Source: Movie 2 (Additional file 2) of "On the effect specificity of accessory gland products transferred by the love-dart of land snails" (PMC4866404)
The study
The authors dissect part of the female reproductive tract from the land snail Cornu aspersum, keep it in saline, and record how it responds to mucous gland extracts from its own and other species. In life, the love-dart carries this mucus into the mate.

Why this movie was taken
It is an example trial with gland extract of another helicid, Eobania vermiculata, added to the bath. The preparation comprises atrium, copulatory canal, diverticulum (a blind-ended duct that receives the spermatophore), and bursa copulatrix with its tract. It lies in a small dish with 2 ml saline; pins in the base stand on both sides along the diverticulum. Black tape squares (about 2 mm²) glued on diverticulum, copulatory canal and atrium are position markers, not stains. A pipette is over the dish in the first frame. Single colour view, no clock or scale bar; sped up 8 times (original 50 s).

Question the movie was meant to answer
Does the diverticulum change after the extract is added, and if so how and when?

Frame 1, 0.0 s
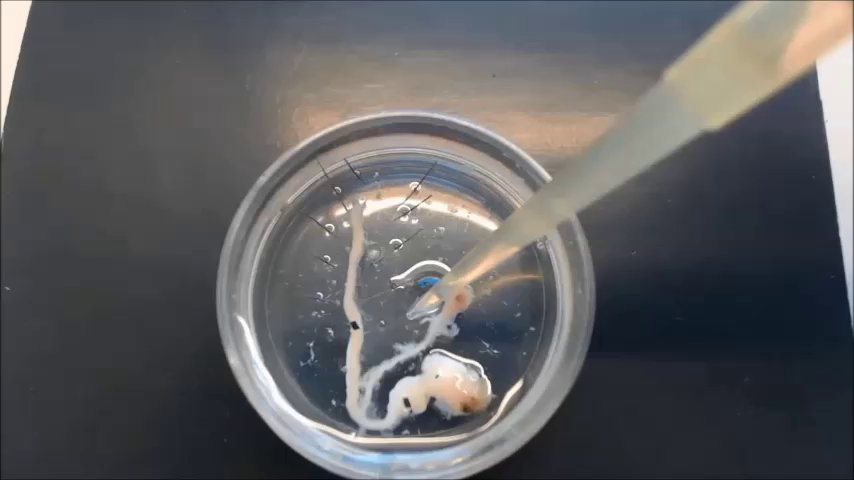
This is the sperm-receiving part of a *Cornu aspersum* reproductive tract, isolated in saline, so any movement must come from its own muscle and whatever local nerves remain. The bulky atrium leads into the copulatory canal, which bends round to a fork. One branch is the long, blind-ended diverticulum, and the other is the thinner tract running to the rounded, brownish bursa copulatrix beside the pipette tip.

In mating, the diverticulum receives the partner's spermatophore. Sperm that leave it can travel toward storage, while material reaching the bursa is digested. Earlier work in this species showed that dart mucus alters the contractions of this tract and closes off the bursa tract, favouring sperm survival. The trial asks whether *Eobania* extract can engage the same muscle response, which would suggest that the active substance or its target is shared between species.

The diverticulum now looks extended and probably relaxed: it runs almost straight from the fork to its free tip among the pins, with no obvious constriction or kink, and its tape lies partway along. This is the baseline length. The pipette is over the dish, but one frame cannot show whether extract has been released, or whether the muscle is contracting spontaneously.

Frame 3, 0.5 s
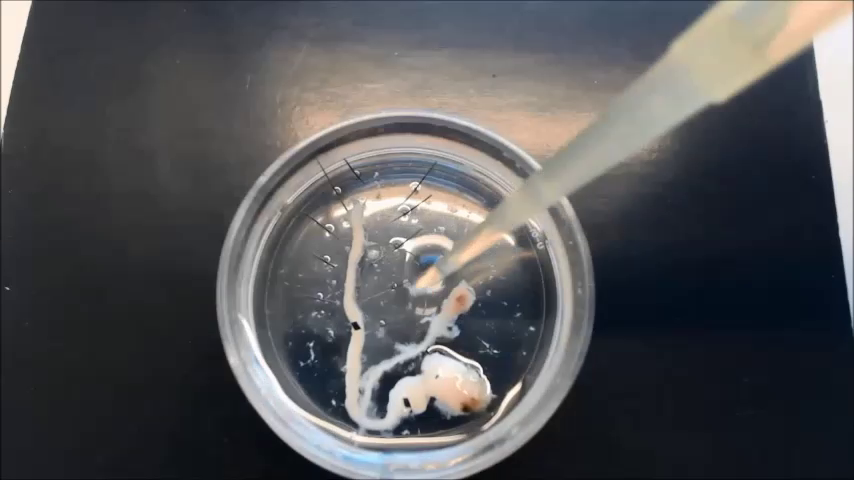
The diverticulum has not responded yet. It keeps the same length and gentle curve between the fork and its blind tip, its tape marker has not moved relative to the pins, and the copulatory canal, atrium and bursa tract also hold their shape. At eightfold speed this interval is about 4 s of real time, so the muscle wall shows neither a spontaneous contraction nor an immediate twitch to the disturbance of the bath.

Only the pipette has clearly moved, its tip shifting at the liquid surface near the bursa. The saline beside the duct is still clear, so nothing yet shows that extract has left the pipette. The tissue is probably still in plain saline, and its stillness says nothing about whether *Eobania* extract is active. It does give a brief, quiet baseline for judging later shortening.

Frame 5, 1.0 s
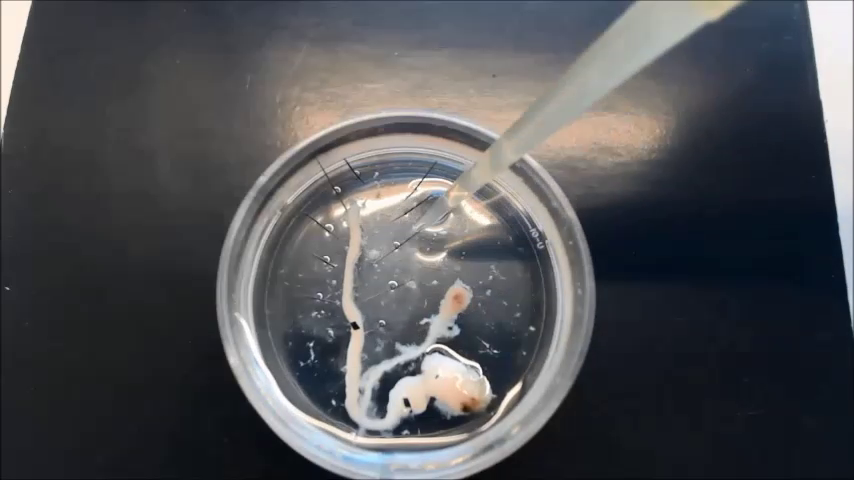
The diverticulum now meets the extract, probably for the first time, and does not react at once. A faint cloud has appeared in the saline between the bursa and the middle and distal diverticulum, where the bath was clear before. It is most likely suspended material from the gland: in related experiments from the same group, extract was made by crushing the gland in saline (PMC5358325). Release therefore falls between about 4 and 8 s of real time, and the side of the duct facing the bursa is exposed first.

The blind tip still lies level with the same pins, the tape marker has not moved toward the fork, and no stretch of the duct has narrowed or thickened. Any slight sideways sway without shortening is better explained by fluid pushed around by the pipette, whose tip has moved toward the distal pins. The canal, atrium and bursa tract are also still, so neither stirring nor the first contact with extract triggers an immediate contraction.

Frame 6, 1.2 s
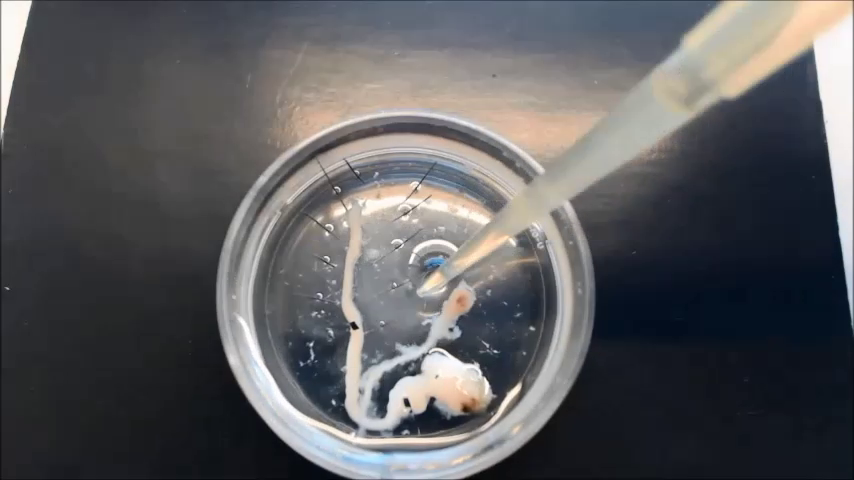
The diverticulum remains at rest about 10 s of real time into the recording while the cloud of extract thickens beside it. The haze now fills more of the open saline between the middle of the duct and the bursa, so delivery is continuing, but the blind tip, bends and tape marker hold their places against the pins and the wall shows no local narrowing or thickening. The copulatory canal, atrium and bursa tract have not changed shape either.

The pipette tip has swung back from the distal pins to the saline between the diverticulum and the bursa. Different parts of the tract are therefore meeting extract at different moments, with the middle and distal diverticulum ahead of the canal and atrium. The bursa and its tract stay still with the tip so close, which suggests that they are not readily set off by nearby flow. The muscle has now been beside extract for at least a few seconds without contracting, as might be expected if active molecules must penetrate the outer tissue before reaching muscle or nerve endings.

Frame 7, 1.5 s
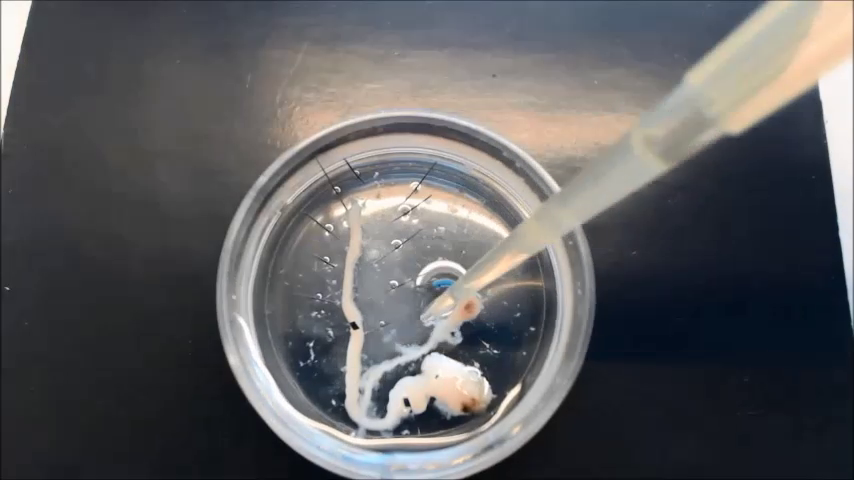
The diverticulum is still at rest about 12 s of real time into the recording, although the cloud of extract now spreads along it toward the fork and the bursa tract. Its blind tip, gentle bends and tape marker hold their places against the pins, and no stretch of its wall has narrowed or thickened. The copulatory canal and atrium also keep their shape.

The bursa is the only organ that has shifted, moving slightly away from the diverticulum as the pipette tip comes in beside it, over the end of its tract. This is most likely passive. The bursa hangs free on a thin, flexible tract, so fluid or contact from the tip could push it aside, whereas active shortening of the tract should draw it back toward the fork, which is not seen. Most of the tract is now probably within reach of extract, so the continued stillness reflects a delay in the tissue rather than missing stimulus.

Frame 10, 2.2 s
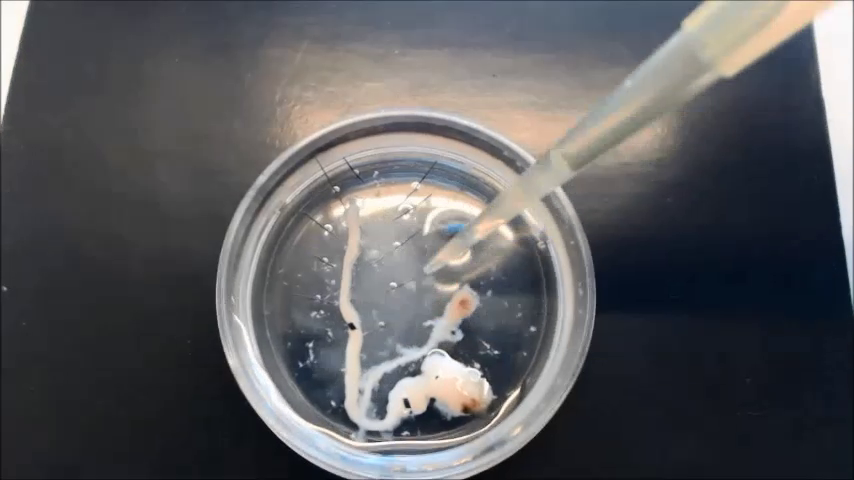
The diverticulum has not shortened about 18 s of real time into the recording, about 10 s after the extract cloud first reached it. The cloud now lies on both sides of the duct, so its whole wall is probably exposed. The blind tip stays level with the same pins, the tape marker keeps its distance from the fork, and the wall shows no travelling constriction. The middle stretch has swayed slightly away from the bursa, making the bend just beyond the tape a little clearer. With length unchanged and the pipette still moving, this is probably drift in stirred saline, though a weak, one-sided contraction of the wall cannot be excluded.

The bursa has swung back slightly toward the diverticulum as the pipette tip draws away from it. This supports the earlier reading that it was pushed aside passively. Its tract has not visibly shortened or narrowed, and the canal and atrium are unchanged. The tissue is still in its delay before any strong response, while penetration to the muscle probably continues.

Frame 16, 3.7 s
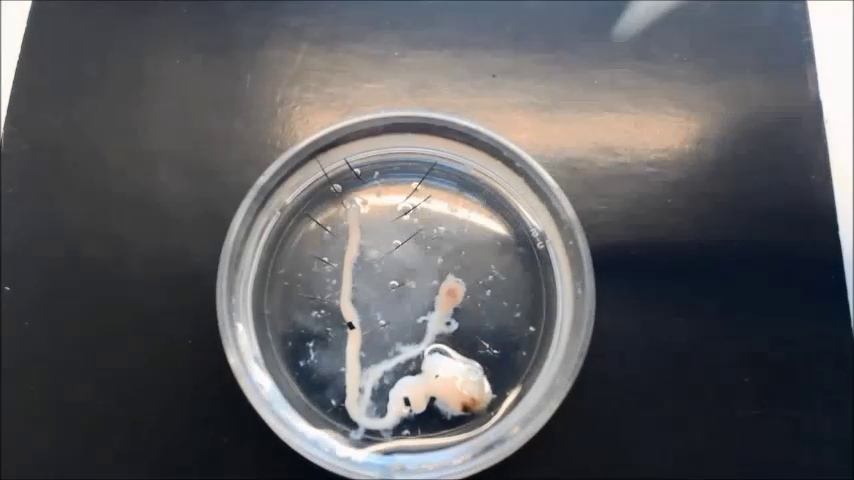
The diverticulum has still not contracted about 30 s of real time into the recording. Its blind tip, the bend beside its tape marker and its width all hold against the pins, and the atrium and copulatory canal keep their shape. The extract has very probably now been delivered in full: the pipette pushed out an air bubble above the bursa, as an emptied tip does, and then left the dish. From here the tissue is bathed without further stirring, so later shortening can be credited to its own muscle with more confidence.

The bursa swung toward the diverticulum only as the pipette was withdrawn, staying about as far from the fork as before. This points to a passive swing on its flexible tract as fluid or surface forces were released, not tract shortening. The continued delay is compatible with slow penetration to the muscle, but also with an inactive extract.

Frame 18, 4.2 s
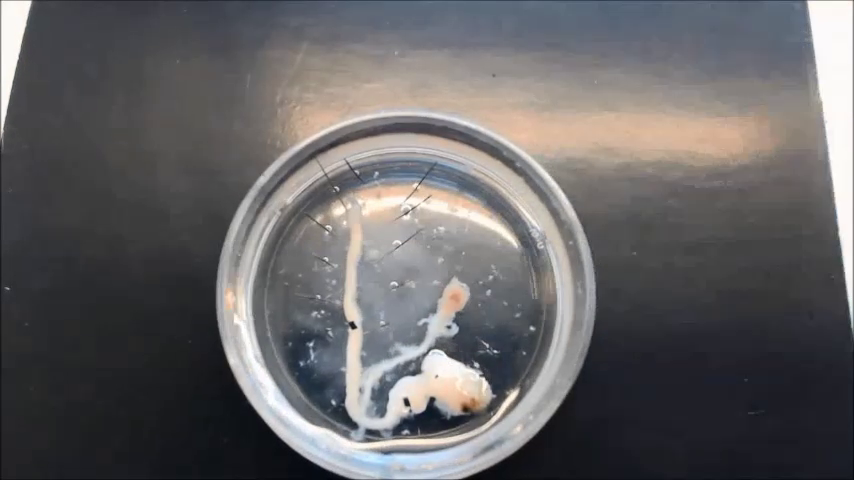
The diverticulum is still relaxed about 34 s of real time into the recording, some 4 s after the last view. Its blind tip stays level with the same distal pins, its tape marker keeps its distance from the fork, and its wall shows no constriction or thickening. The middle stretch has moved slightly toward the bursa side, so the bend by the tape is a little gentler. The bursa has also shifted very slightly, without a clear pull on its tract. With no shortening, this fits floating tissue settling as the saline calms now that the pipette is out of view, though a very weak change in wall tone cannot be excluded.

The atrium and copulatory canal hold their position; the altered glint on the atrium follows the change in lighting. The muscle is therefore still in its delay, or not responding, while any active molecules are probably still mixing and penetrating the wall.

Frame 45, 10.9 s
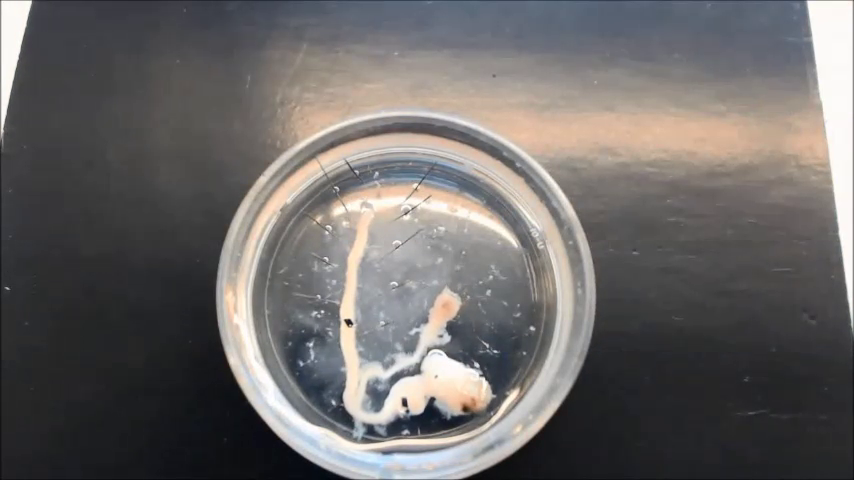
The tract starts to respond during this interval, which runs about 54 s of real time to 87 s. After the last view the organs stay still for only a few seconds more. From roughly 40 to 50 s, bursa, fork and distal diverticulum all begin to creep, about 35 to 40 s after the extract cloud reached the duct. The blind tip swings toward the bursa side and comes back toward the fork, and the duct is about 5% shorter along its length. Most of this loss lies beyond the tape. The tape and the fork shift a little together toward the distal pins, so the basal part is hardly shorter yet. No constriction travels along the wall.

The bursa moves steadily toward the fork while the base of its tract is thrown into a loop. With the pipette gone, this sustained approach fits contraction of the tract better than the earlier passive swings, though drift of the free bursa could contribute. The canal's deep bend rises slightly, so the canal may be joining in, while the atrium and the pins stay put, which rules out movement of the whole preparation. Longitudinal muscle is probably gaining tone as extract penetrates, but without a control, spontaneous activity remains possible.

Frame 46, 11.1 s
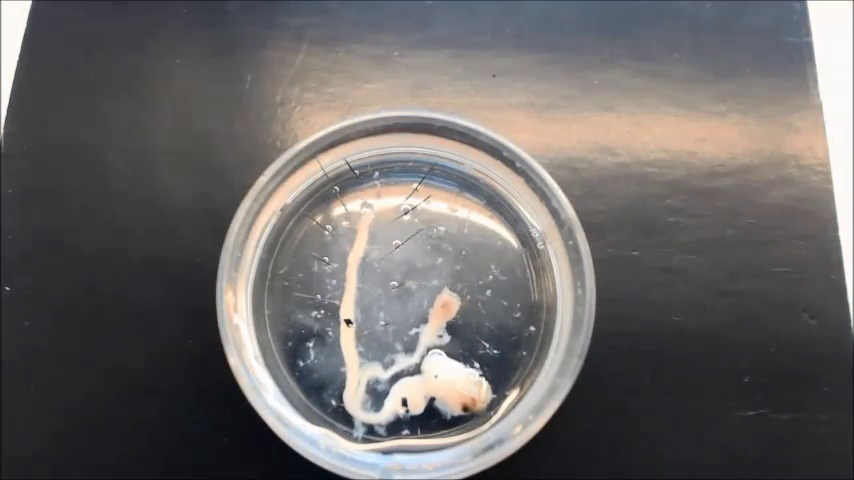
The tract did not visibly change over this interval, which is only about 2 s of real time (to roughly 89 s). The diverticulum keeps its length, its smooth lean toward the bursa side and its tape position, and the bursa and its kinked tract stay where they were.

The diverticulum is therefore not twitching or passing a fast wave of contraction at this moment. That is compatible with the slow gain in muscle tone suggested earlier, since a shift of a few percent over nearly a minute would be too small to see in 2 s. It is equally compatible with tissue that drifted and has settled, so this view neither strengthens nor weakens the case for a response to *Eobania* extract. Continued approach of the blind tip toward the fork would be the better test.

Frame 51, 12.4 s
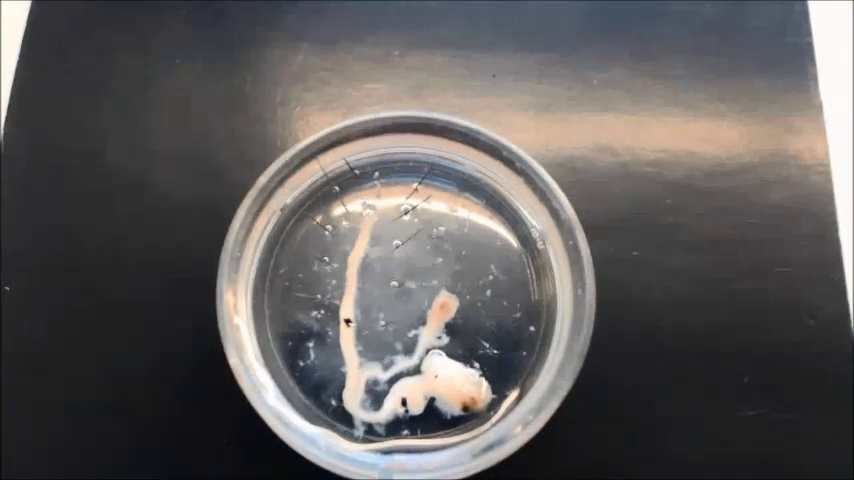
The tract keeps contracting at the same slow pace over about 10 s of real time, to roughly 99 s. The distal diverticulum leans further toward the bursa side and its blind tip draws slightly nearer the fork, while the fork itself rises a little toward the tape. The duct is now about 6% shorter than at rest. No constriction travels along the wall.

The bursa also creeps on toward the fork, and the canal's bend rises a little more, while the atrium and pins stay put. Each shift is small, but they all continue the direction and speed of the previous minute. That fits a slow rise in longitudinal tone, probably stronger on one side of the diverticulum, better than a duct that drifted once and then settled. Spontaneous contraction would look the same, so the role of *Eobania* extract is still unproven.

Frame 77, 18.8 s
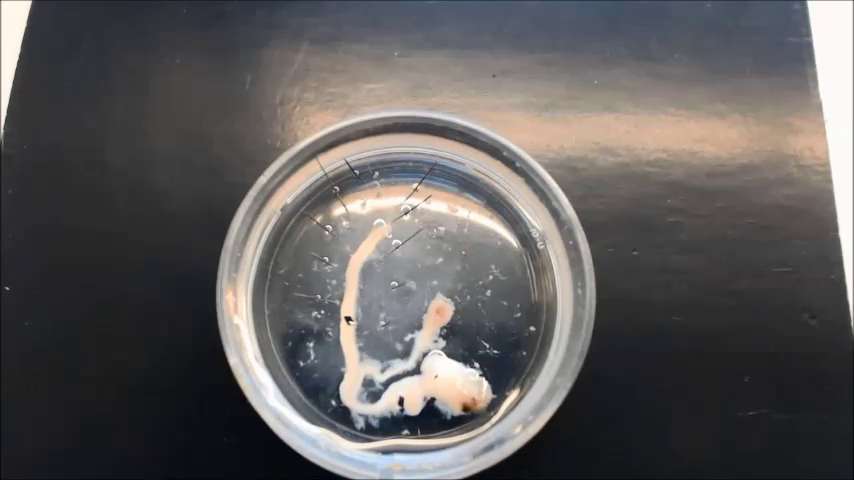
The diverticulum is now clearly contracting. Over about 51 s of real time, to roughly 150 s, its blind tip moves steadily toward the bursa side and back toward the fork, sharpening the bend in its distal part, and the duct loses another 6 to 7% of its length, making about 12% since rest. The distal part loses the larger share, but the fork also rises toward the tape, so the basal part is shortening too. The tape itself has shifted slightly toward the distal pins, carried by the basal part as the fork rises. The tip has now passed the test of continued approach to the fork.

Smooth, one-directional movement long after the pipette left fits a sustained rise in longitudinal muscle tone, stronger on the inner side of the bend, better than settling saline. No constriction travels along the wall, so peristalsis is not evident. The bursa moves further toward the fork and the canal's deep bend becomes shallower, while the atrium stays put, pointing to wider muscle activation. The delay fits slow penetration of *Eobania* extract, but spontaneous contraction cannot be excluded without a saline control.

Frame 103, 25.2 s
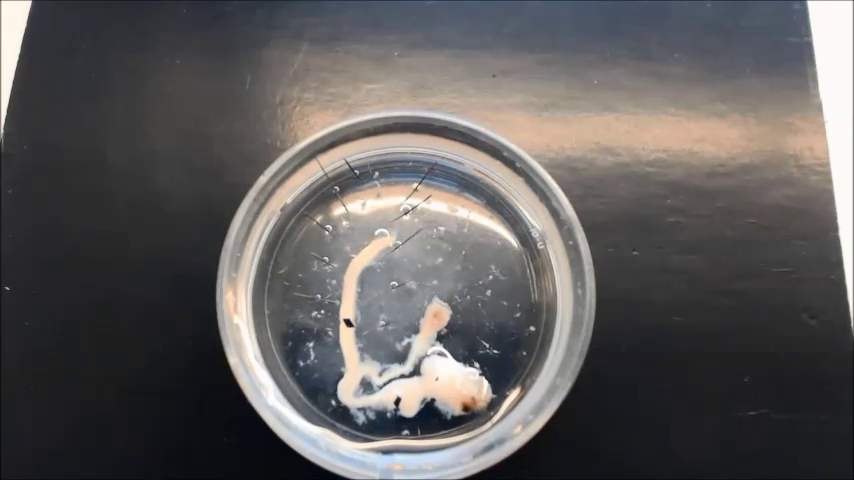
The diverticulum continues to shorten, but the contraction has moved to its basal half. Over about 51 s of real time, to roughly 202 s, the tape edges toward the fork and the fork rises toward the tape, so the stretch between them loses about a tenth of its length. The part beyond the tape hardly shortens further; instead its bend spreads into a smooth arc, and the blind tip draws back from the distal pins to rest beside a nearer one. The whole duct has lost about 5% more, making roughly 17% since rest.

The movement is gradual, with no twitch or travelling constriction. This fits a sustained contraction of longitudinal muscle that developed first distally and then near the fork, and is stronger on the inside of the arc. The bursa has almost stopped approaching, but the copulatory canal is clearly active: its deep bend flattens and its tape shifts toward the fork while the atrium stays nearly put. Such coordinated retraction makes drift unlikely. *Eobania* extract is a plausible trigger, but spontaneous activity still needs a saline control.

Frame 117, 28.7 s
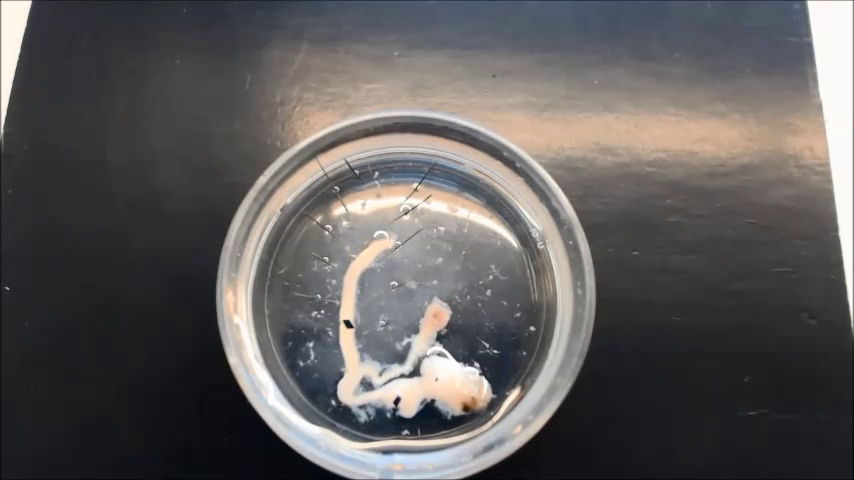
The diverticulum keeps the shortening it has gained and is still contracting slightly over the next 28 s or so of real time, to roughly 230 s. The fork and the tape draw a little closer together, so what activity remains lies mainly in the basal half. The distal arc keeps its length and shape, with the blind tip beside the same pin. The change is only about 1% of the duct's length, a clear slowing from the previous minute.

The duct does not relax back toward the distal pins or pass a constriction along its wall. That favours sustained longitudinal tone over a brief twitch or peristalsis. The copulatory canal goes on straightening slightly, while the bursa and the atrium hold almost still. The canal and the basal diverticulum, which meet at the fork, are thus still drawing in after the bursa has stopped. Whether *Eobania* extract caused the contraction remains open without a saline control.

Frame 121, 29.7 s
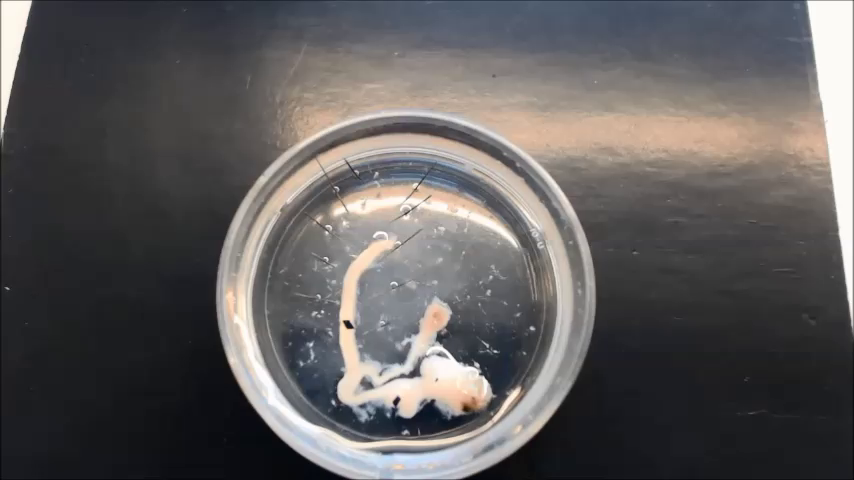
The tract did not visibly change over this interval, about 8 s of real time, to roughly 238 s. The diverticulum holds its shortened, bent shape: its blind tip stays beside the same pin, its distal bend is no sharper or gentler, and its tape marker keeps its distance from the fork. The bursa, its kinked tract, the copulatory canal and the atrium also stay put.

The muscle is therefore neither relaxing nor twitching at this moment, which is compatible with sustained tone holding the length already lost. The hold is too brief to show whether contraction has reached a plateau, since the recent creep would be barely detectable in 8 s. Nor does stillness alone prove active tone, because a floating duct with little restoring force could stay bent after its muscle had eased. Re-extension toward the distal pins, or further retraction, would help separate these possibilities.

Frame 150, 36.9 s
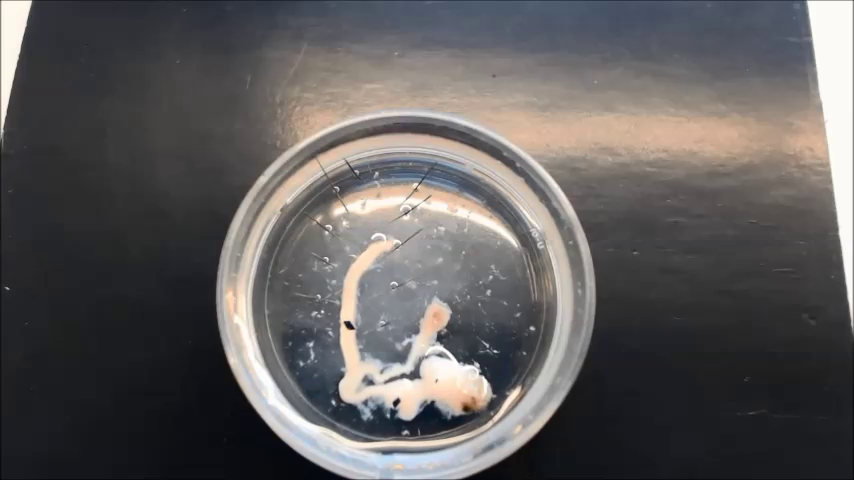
The diverticulum's contraction has slowed but not stopped. Over about 58 s of real time, to roughly 295 s, the duct loses about another 3% of its length, less than in earlier intervals of similar length, making roughly a fifth since rest. Part of this comes from the fork and tape drawing closer together, and part from the blind tip, which begins to pull back along the arc. The bend itself keeps its shape.

The duct neither re-extends toward the distal pins nor passes a constriction along its wall. This fits longitudinal muscle adding slowly to a sustained tone, as slow molluscan smooth muscle can. The tip still lies beside a pin that could limit further bending. The copulatory canal also changes: its bend is now almost straight, and the fork starts to shift toward the atrium, which suggests that the canal is shortening as well. The bursa stays still. The link to *Eobania* extract is unproven without a saline control.

